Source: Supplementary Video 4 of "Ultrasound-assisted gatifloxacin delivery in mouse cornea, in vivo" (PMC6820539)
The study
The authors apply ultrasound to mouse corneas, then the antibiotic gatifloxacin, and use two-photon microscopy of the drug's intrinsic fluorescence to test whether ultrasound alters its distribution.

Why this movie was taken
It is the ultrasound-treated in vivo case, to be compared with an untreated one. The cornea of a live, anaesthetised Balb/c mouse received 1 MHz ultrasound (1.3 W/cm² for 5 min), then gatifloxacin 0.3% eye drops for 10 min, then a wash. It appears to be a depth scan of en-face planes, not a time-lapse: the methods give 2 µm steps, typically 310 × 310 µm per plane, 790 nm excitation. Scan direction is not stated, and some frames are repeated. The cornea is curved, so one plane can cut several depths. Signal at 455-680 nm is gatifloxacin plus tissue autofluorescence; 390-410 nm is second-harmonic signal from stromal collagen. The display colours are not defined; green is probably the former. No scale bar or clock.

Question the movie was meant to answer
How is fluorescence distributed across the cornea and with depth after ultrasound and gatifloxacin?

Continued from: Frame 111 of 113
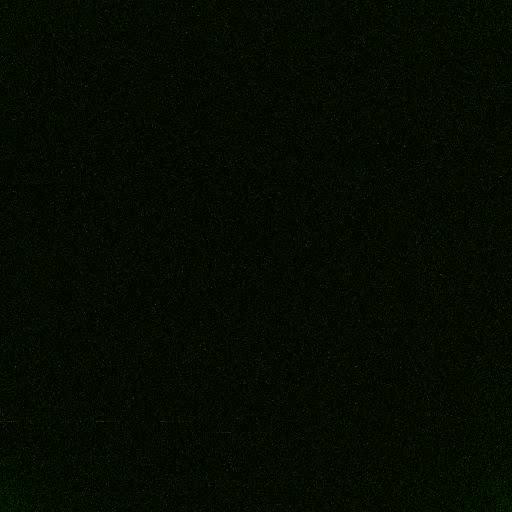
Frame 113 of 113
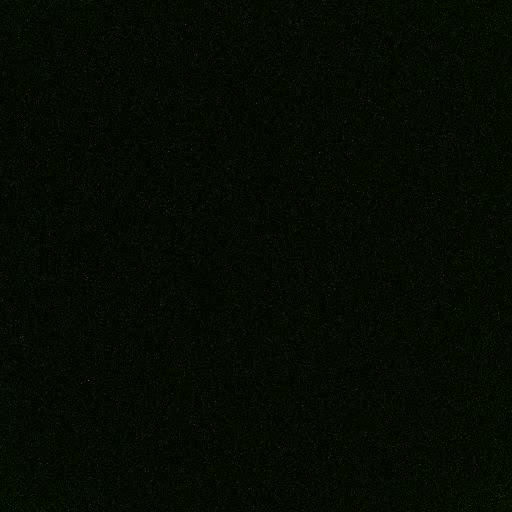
The scan ends in what is probably aqueous humour, with little further change. The glow attributed to endothelium weakens again in the lower corners, leaving only near-noise traces around the margins, as the edge of a domed layer would. The brief line dashes are gone, so they were a scan or detector disturbance and not cells.

Across the whole depth, the signal is strongest in the thin superficial epithelium, drops steeply in the cells beneath, and is very weak in the presumed stroma apart from scattered cells. If gatifloxacin dominates the surface signal, most detectable drug remained in the outer cells after ultrasound, although autofluorescence contributes and the display compresses the highest signals. The layer order, the roughly 110 µm from surface to inner boundary and the two nested domes identify the stroma better than any single plane could. Whether ultrasound raised uptake into those surface cells needs comparison with untreated eyes.

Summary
The mouse cornea limits drug entry with a stratified epithelium, whose tight-junctioned superficial cells cover wing and basal cells. Below lie collagen stroma with sparse keratocytes, then endothelium and aqueous humour. The 113 frames hold 72 distinct depths, about 140 µm at 2 µm steps, so they map where fluorescence lay after treatment and do not show drug moving.

The scan first grazes one superficial cell (frames 1-3), then cuts a wider, near-saturated sheet (4-5). That sheet opens into a ring around dimmer, probably wing, cells and leaves the field almost completely by frame 20. A thin shell curved over the dome explains this. A grainy, probably upper basal, layer follows from centre to edge (about 20-42). The epithelium's uneven underside leaves broad strands (about 41-50). Dark tissue with scattered cells, probably stroma and keratocytes, fills roughly frames 50-90. A faint curved layer, probably endothelium, reaches the centre by about frame 93, some 110 µm below the surface, opens into a ring (97-105) and retreats to the corners by 109. The last frames are probably aqueous humour.

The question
The movie answers partly. After ultrasound and gatifloxacin, fluorescence is strongest in a thin superficial epithelial layer (frames 4-17) and much lower in the cells beneath (9-39). It is very weak in presumed stroma apart from scattered cells (50-90), faint in the probable endothelium (93-109), and undetected in the aqueous (111-113). No deep reservoir is visible.

How much of this is drug is unresolved: autofluorescence shares the band, the display compresses the brightest signals, and signal weakens with depth. Earlier work on gatifloxacin without ultrasound found the same order, with only the superficial epithelium clearly above autofluorescence after 10 minutes [PMC4853790]. The study's untreated in vivo scan also runs from a strong surface shell through dim epithelium and very weak stroma to a faint inner layer. Its stroma is no weaker than the treated one, so the pair offers no sign of extra drug there. One eye of each kind, with unstated imaging settings, cannot settle what ultrasound changed; repeats and a drug-free control are needed. No collagen signal appears to be displayed, so layers are inferred from cells, order and depth.

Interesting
First, the strong surface layer is about 8 µm thick at half height after ultrasound (blur included), against about 5 µm in the untreated scan measured the same way. Ultrasound may have let drug spread through more layers of surface cells, but display compression, different settings or ordinary variation between eyes could also widen it. The first surface cell also outshines its neighbours even near the top of the scale (frames 3-4), so loading or autofluorescence probably differs between cells. I am confident of the measured drop, but not of its cause. Unsaturated scans of several eyes with and without drug or ultrasound, plus fluorescence lifetime and a junction tracer, would test this.

Second, grains 3-5 µm across, spaced about 8-10 µm apart, form a curved layer about 20 µm above the epithelium's base (about 20-42). They could be mitochondria-rich cytoplasm or drug-loaded lysosomes in basal cells. A grainy layer also appears in the untreated scan, so ultrasound is not required. I am moderately sure of the layer, and unsure of the organelle. Mitochondrial and lysosomal dyes, with drug-free eyes, would separate these.

Third, the inner layer outshines the tissue above it (about 93-105), and does so in the untreated scan too. Endothelial NAD(P)H is plausible, as is drug held there after crossing the stroma; densely packed cells alone could make this layer brighter than stroma. I am fairly sure it is a curved boundary, but less sure of its source. Lifetime imaging and an endothelial junction stain would test both.

